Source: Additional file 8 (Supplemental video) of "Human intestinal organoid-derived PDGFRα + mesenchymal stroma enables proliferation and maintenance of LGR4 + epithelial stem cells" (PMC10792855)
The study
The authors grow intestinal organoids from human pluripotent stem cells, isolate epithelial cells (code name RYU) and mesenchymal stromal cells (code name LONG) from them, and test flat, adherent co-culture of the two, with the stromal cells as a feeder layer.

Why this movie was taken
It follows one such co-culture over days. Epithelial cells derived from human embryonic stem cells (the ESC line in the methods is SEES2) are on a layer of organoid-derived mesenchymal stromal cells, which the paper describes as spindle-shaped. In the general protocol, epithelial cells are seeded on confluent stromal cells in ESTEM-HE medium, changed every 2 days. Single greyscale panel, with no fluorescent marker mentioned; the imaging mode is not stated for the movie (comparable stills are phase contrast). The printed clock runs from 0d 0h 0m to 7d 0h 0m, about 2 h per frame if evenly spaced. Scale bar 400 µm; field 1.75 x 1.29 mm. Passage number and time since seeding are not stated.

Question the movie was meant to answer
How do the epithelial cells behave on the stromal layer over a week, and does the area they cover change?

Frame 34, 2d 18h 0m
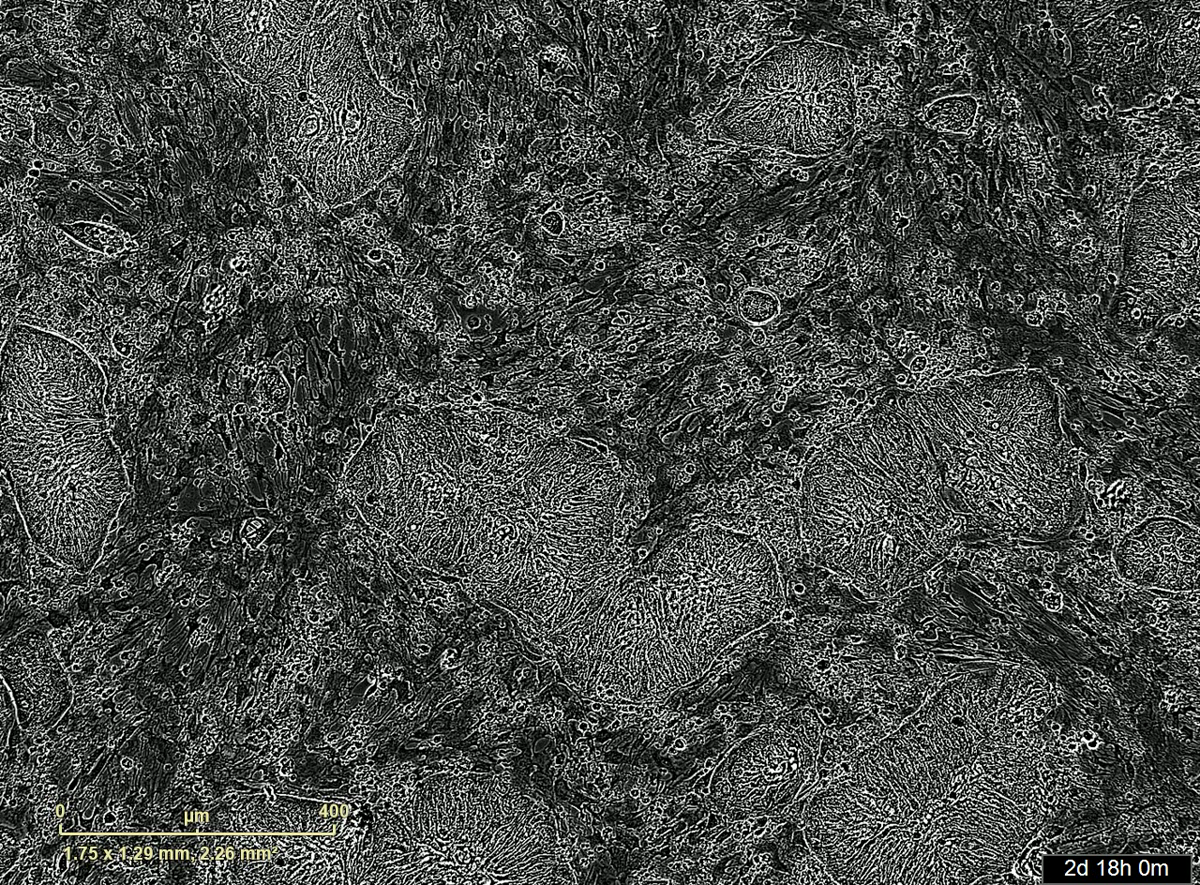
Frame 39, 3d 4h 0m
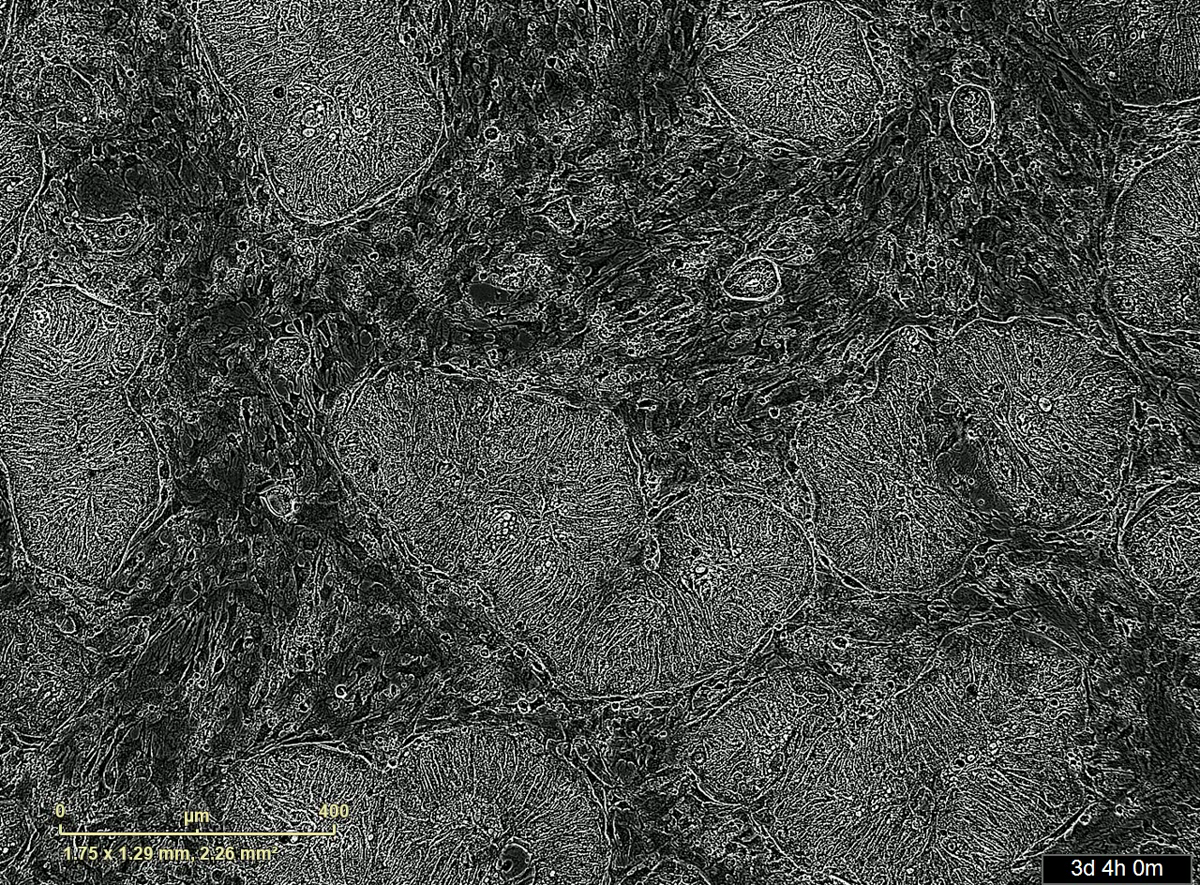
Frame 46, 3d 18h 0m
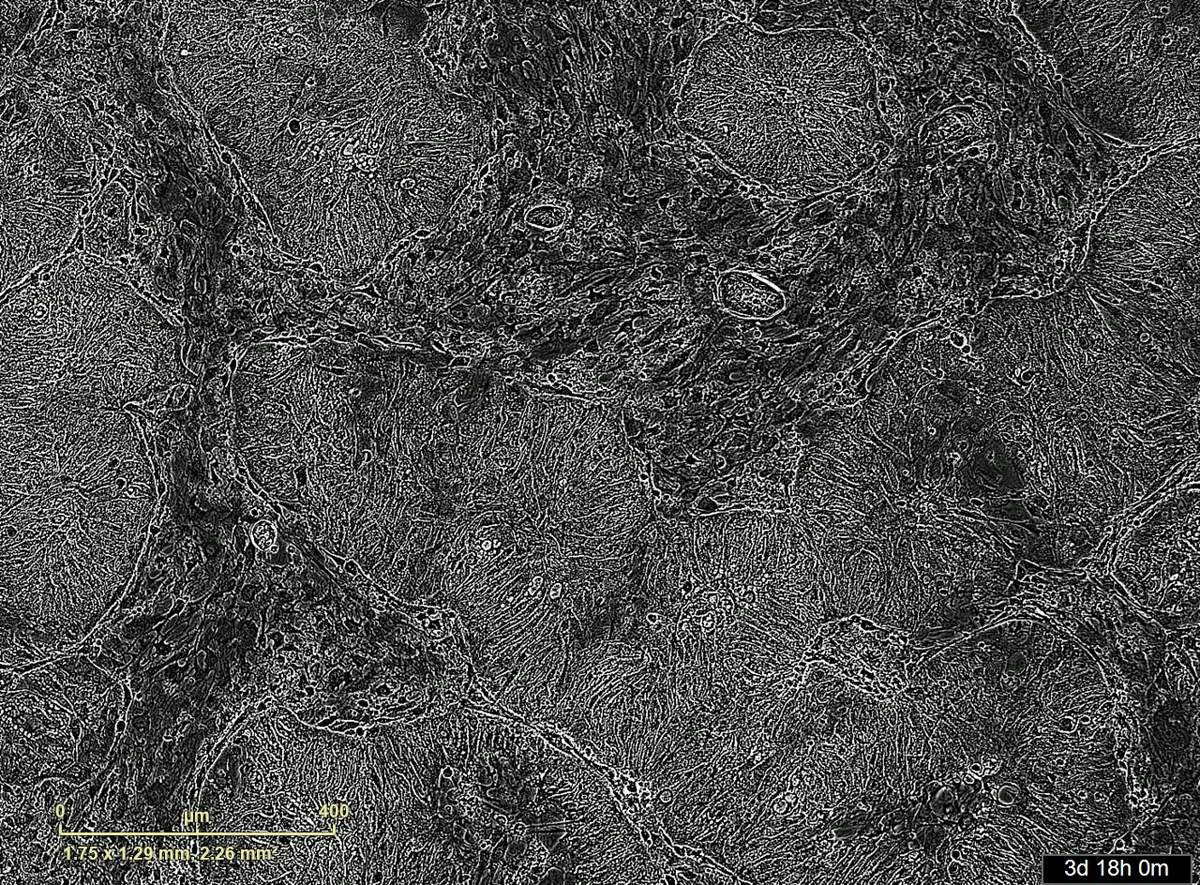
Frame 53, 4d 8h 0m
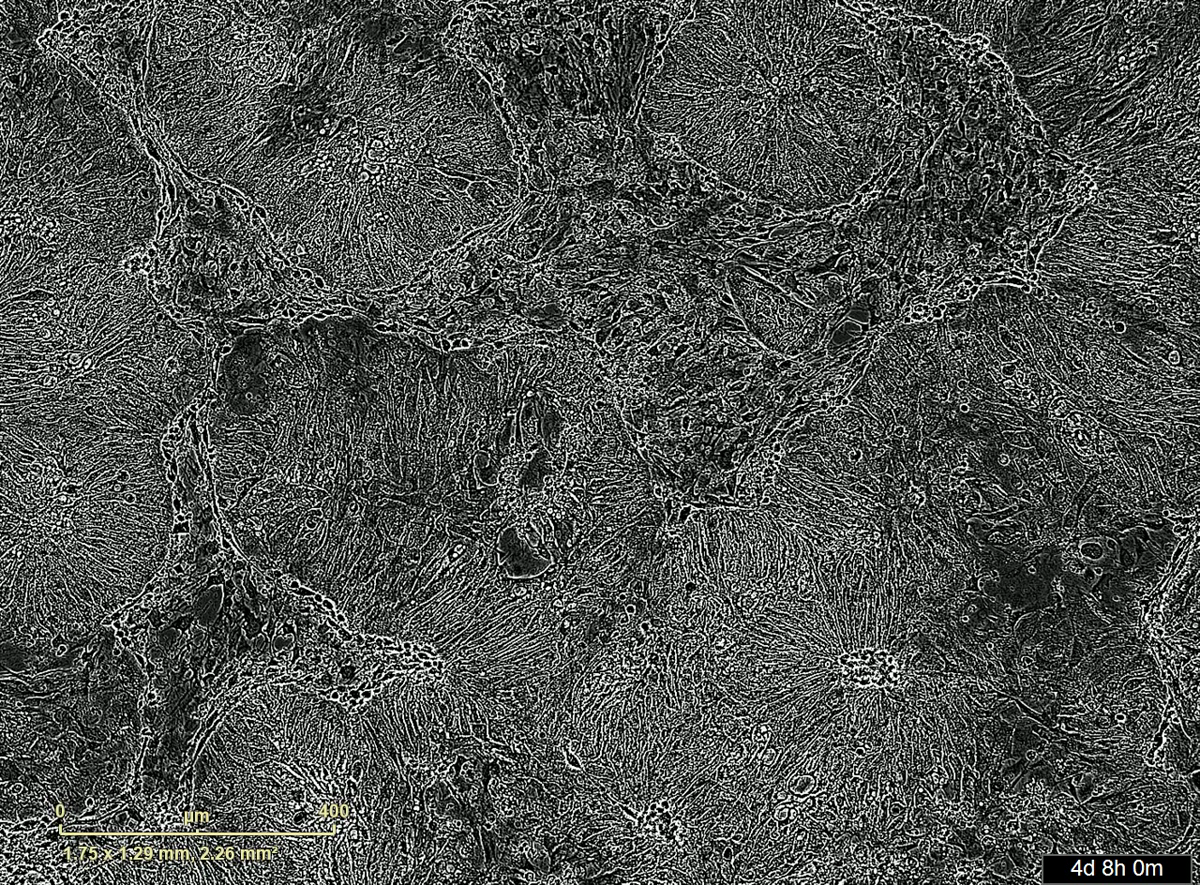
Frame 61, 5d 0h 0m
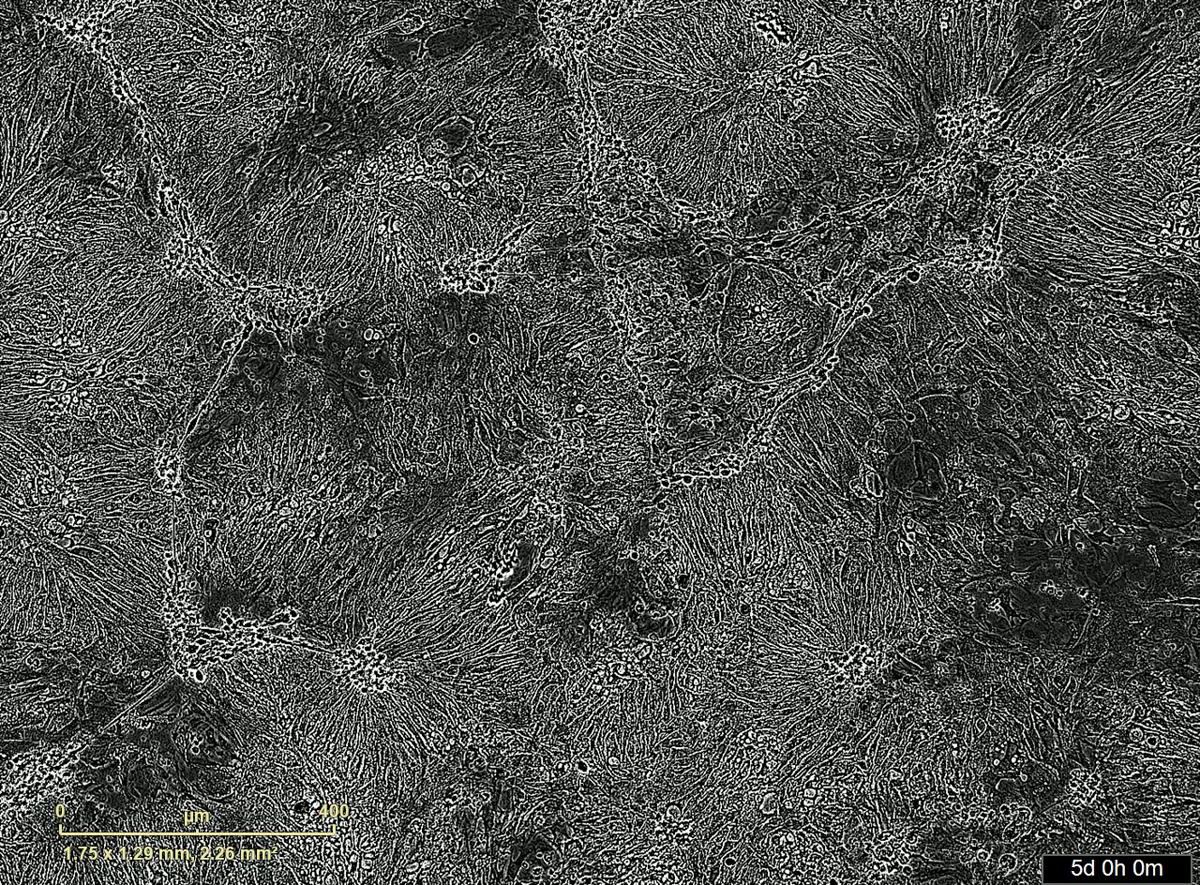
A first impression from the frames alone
A stromal cord thins, straightens, parts and recoils while the enclosed tongue rounds into a compact cluster. Seen: a broad, curved strand at frame 44 becomes a single straight line by frame 51 and is gone by frame 53. The outer knot then lies about 70 µm farther out, and the tongue has become a compact cluster about 80 µm wide with radial cells around it. Similar straightening and shortening occurs in the diagonal cord by about 5d 12h to 5d 18h. Inference: stroma may be cleared partly by its own contraction and breakage, not only by being pushed or overgrown. Which cell type carries the tension is unknown, and pulling by the sheets could also load the cord.

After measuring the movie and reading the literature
A support-cell strand parts and its knot jumps
In one week-long film of gut lining cells spreading over support cells, all four support-cell strands examined came apart, and in the only one measured the strand lengthened and straightened first and the knot at its end then jumped about 85 micrometres in two hours, which hints at tension but does not prove it.

The main gap comes first: recoil was measured at one cord only, tension was not tested, and frames 2 h apart cannot show a fast spring-back.

When gut epithelial colonies spread over their stromal feeder and begin to meet, the remaining stroma is squeezed into islands, tongues and knots joined by cords. The first reader saw one cord straighten, part and recoil. The pixels confirm the sequence, with two corrections.

Between frames 44 and 51 the strand changes from a broad curve to a single straight line. A line search lifts it above a sheet-only control at frames 50 and 51, but not reliably earlier or at frame 52. At frame 52 it is free at the tongue end, with a gap; at frame 53 it is gone. In that last interval the knot at the other end steps outward by 83-89 µm, by hand reading and by three automated bands. Smaller steps, including the one just before, are within the jitter of the fit. Drift is at most 2 px. Sheet patches behind the cord moved 0-1 px in that interval; tissue right of the knot moved 18 px, and some matches are weak. The knot's corner opens from 61 to 126 degrees over frames 51-53, but it had begun to open with the cord intact. Tension would produce this; so, less well, would other causes.

The corrections: the cord grew from about 146 to 239 µm before failing, so it was drawn out, not shortening. The tongue had done most of its rounding before the break and did not spring back, so one of two ends moved. Nodes that compact, or sheets that carry nodes apart, would both stretch the cord; which supplies the load is open. The paper's stromal cells carry alpha-smooth muscle actin, which makes contraction plausible only.

Three other cords in the movie part, by eye: one at lower left leaves a bead, a horizontal one parts between frames 64 and 65, a diagonal one shortens to its knot by frame 70. No speed was measured for them, and there is no second movie.

The paper uses the video to illustrate expansion between passages. Figures 2-4 and supplements S1-S4 do not show the event; Figs 1, 5, 6 and S5-S7 were not opened. Fig. 4 places stroma under the epithelium, so parting of a cord does not mean all stroma has gone. The nearest paper opened, on smooth muscle sheets, describes bridging cells that stretch, tear off at peak speed and leave clusters with radial cells. What remains new is the setting, on one measured event.

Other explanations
1. Sheets carry the nodes apart and passively stretch the cord (about 25% as sole cause). For: the cord lengthens, sheets grow and merge, some patches move 8-18 px the same way. Against: the knot's 57-62 px step at f52-53 is not matched by patches behind (0-1 px) or below (6 px, low margin).
2. Epithelium covers the cord or it leaves focus, and the knot simply retreats (about 12%). For: thin-cord contrast is near sheet texture in most frames. Against: free end with a gap at f52, the knot step, a stranded bead at a second cord.
3. Cord cells die, or crawl into the knot (about 8%). For: 2-h frames allow it. Against: the knot's corner flattens across the same frames, though that had begun earlier.
4. Drift or display processing: rejected; drift at most 2 px at f51-53.

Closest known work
Nearest: PMC10008632 (opened). Smooth muscle sheets open holes by contractility; cells spanning the hole stretch, speed peaks at about 150 µm/h, they tear off and speed falls below 20 µm/h; aggregates with outward-pointing radial cells round up; modelled as viscoelastic fracture and active dewetting. Same: stretching bridge, tear-off, transient speed peak, compact cluster with radial cells. Differs: one cell type, no epithelium, n and models given. Left as new: only the setting, cords between growing epithelial sheets, with one measured event.
PMC9915997 (passages opened): contractile fibroblasts form a web-like network at an epithelium-stroma interface in 3D. Network formation, not cord rupture, in the passages read.
PMC6904747 (passages opened): time-lapse of keratinocyte colonies on 3T3 feeder; cord rupture not described in the passages read.
PMC10805323 (abstract only): fibroblast contractility in mammary branching.
A paper on villi by active mesenchymal dewetting was recalled but not found by search: a lead only.

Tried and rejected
Raw phase correlation was too noisy for drift (occasional 10-26 px shifts); block-match medians were used. Texture maps and a kymograph blur the cord. Cross-profiles gave no usable cord width. Block matching of the knot and tongue had low margins and is not used. My first reading counted the f51-52 knot step as part of the jump; jitter of the same size with the cord intact rules that out. Cord shortening before the break was rejected: it lengthens. The break as cause of tongue rounding was rejected: most rounding comes first.

